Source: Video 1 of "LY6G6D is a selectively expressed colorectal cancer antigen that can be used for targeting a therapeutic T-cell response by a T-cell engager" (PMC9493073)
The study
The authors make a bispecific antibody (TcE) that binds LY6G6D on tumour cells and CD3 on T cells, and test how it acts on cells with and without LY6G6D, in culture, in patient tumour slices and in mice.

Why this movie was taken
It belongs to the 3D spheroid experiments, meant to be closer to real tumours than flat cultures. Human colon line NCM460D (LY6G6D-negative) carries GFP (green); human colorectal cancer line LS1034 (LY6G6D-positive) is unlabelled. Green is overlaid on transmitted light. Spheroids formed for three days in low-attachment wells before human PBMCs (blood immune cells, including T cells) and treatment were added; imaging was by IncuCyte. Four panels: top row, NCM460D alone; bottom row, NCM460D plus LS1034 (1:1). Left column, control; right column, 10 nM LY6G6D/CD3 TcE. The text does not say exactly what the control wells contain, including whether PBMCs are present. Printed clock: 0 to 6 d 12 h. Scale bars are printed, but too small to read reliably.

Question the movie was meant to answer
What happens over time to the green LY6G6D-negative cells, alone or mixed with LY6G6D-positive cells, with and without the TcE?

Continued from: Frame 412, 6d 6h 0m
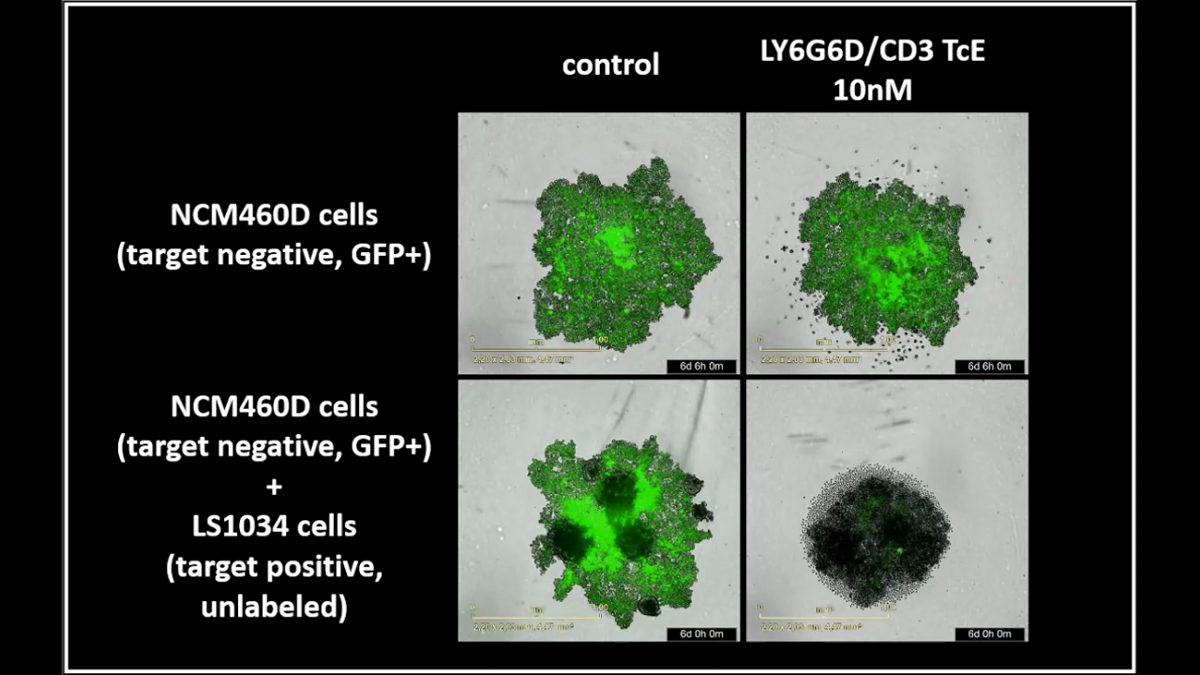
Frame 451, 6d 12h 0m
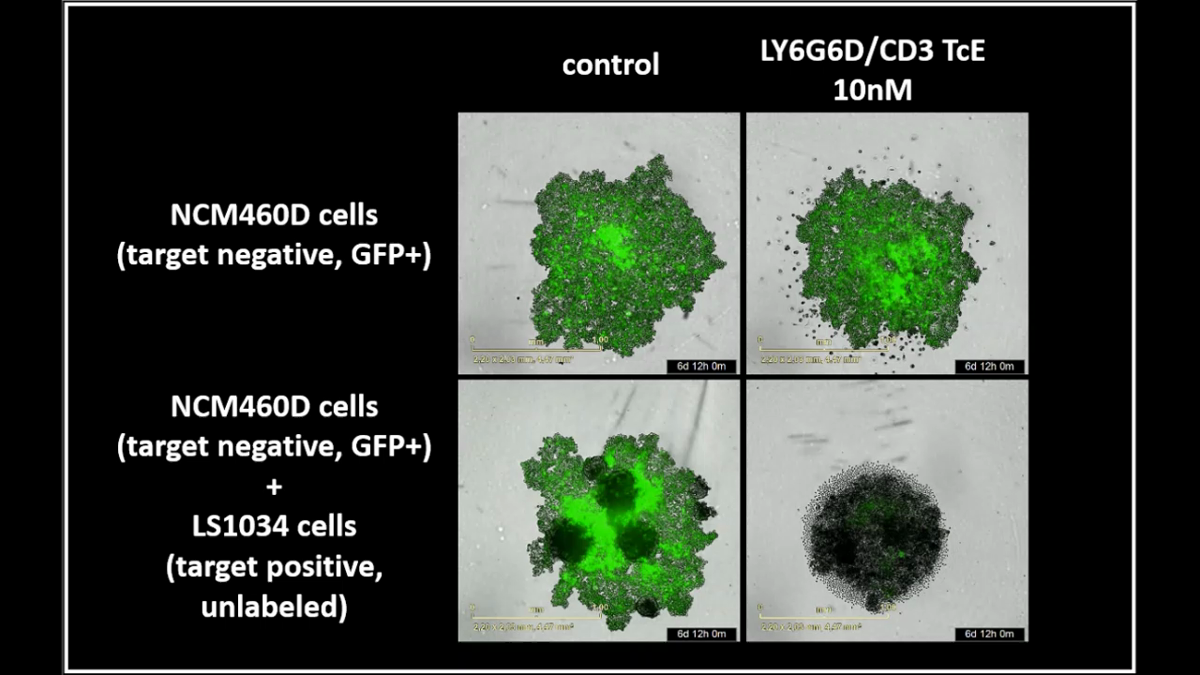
The mixed, TcE-treated spheroid keeps loosening into a remnant surrounded by small cells, and NCM460D shows no recovery. The halo, previously widest along one side, becomes more even around a rounder core, and the lobe at the lower margin rounds up into a small dark clump set within the halo. T cells are probably redistributing as the dead tissue loses cohesion. The clump could be tumour remnant or aggregated T cells. The compact GFP spot is still there, only about a tenth weaker, and faint patches persist around it, so a few NCM460D cells may survive and complete elimination is not shown. Unlabelled LS1034 survivors could likewise hide in the opaque core.

All four wells now read 6 d 12 h. NCM460D alone with TcE keeps a broad GFP-bright centre among scattered immune cells, and in the mixed control NCM460D stays bright around discrete LS1034 nests. This time-matched comparison supports bystander loss that requires LS1034, while its mechanism, and the TcE's share without a confirmed PBMC-only control, remain unresolved.

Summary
A TcE links CD3 on T cells to LY6G6D on LS1034, which in other work triggers granule and cytokine release; NCM460D lacks that anchor. Within 6 h, small cells, almost certainly PBMCs, gather around both TcE-treated spheroids, so gathering does not need target and is probably largely settling. In the mixed TcE well, LS1034 nests darken by 12–18 h and the central ones lose their outlines by 24 h, consistent with T-cell attack but not proof of death. NCM460D GFP still expands through the first day, dims from about 1 d 12 h, is at about half its peak signal by 3 d and about a tenth by 4 d 6 h, then stays low. One compact spot persists to the end. A halo of small cells, probably including dividing T cells, builds from about 3 d 12 h, then widens little while the core lobes and loosens.

NCM460D alone with TcE enlarges its GFP area about fivefold by 6 d 12 h, somewhat behind its control (about sevenfold). In the mixed control, NCM460D also expands about sevenfold around discrete LS1034 nests.

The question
NCM460D cells keep GFP and grow alone, with or without TcE, and in the mixed control. They lose about nine tenths of their peak GFP signal only when TcE, PBMCs and LS1034 are together. The 0 d, 3 d 6 h (mixed wells 3 d 0 h) and time-matched 6 d 12 h frames show this best. The movie answers the descriptive question clearly, with one spheroid per condition. Alone it answers only partly whether this is TcE-driven bystander killing: GFP loss is not a death assay, opaque cells can mask signal, faint patches persist, and these controls show no evident PBMCs. The companion movie (Video 2) helps: its mixed control contains small cells that look like PBMCs, yet NCM460D expands about sixfold, while the TcE well again loses almost all GFP. LS1034- and TcE-dependent bystander killing is therefore the best explanation; the mediator is not identified in this movie.

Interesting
1. NCM460D GFP fades roughly a day after LS1034 nests begin to darken. Cytokines may need time to raise ICAM-1 and Fas on neighbours, as in PMC5570333. In Video 2, an added "triple blockade", whose targets the labels do not name, lets NCM460D expand despite TcE while labelled LS1034 spheroids still lose GFP, so bystander and target killing seem separable. Labelled LS1034 alone there stays bright until about 3 d, so early darkening may be T-cell coverage rather than death; a saturated display could hide early loss. Label LS1034 within the mix, add a death dye, and test each blocker singly.

2. In this movie a broad halo of small cells forms only in the mixed TcE well. It could mean target-driven T-cell expansion followed by a plateau. Video 2 supports target dependence: a similar halo surrounds LS1034 alone with TcE, but no comparable one builds in its control. Dispersed tumour cells and debris may contribute, and the plateau's cause is unknown. Use dye-labelled T cells, CD3 staining and counts, then add fresh LS1034 late to see whether growth resumes.

3. LS1034 probably sorts into compact nests that stay discrete in the control while NCM460D spreads; labelled LS1034 alone in Video 2 also forms a smooth, compact ball. Different adhesion or tension could create this, and might affect T-cell access. Sorting is fairly sure, its effect on access speculative. Label both lines, alter E-cadherin or myosin activity, and map T-cell entry in cleared spheroids.

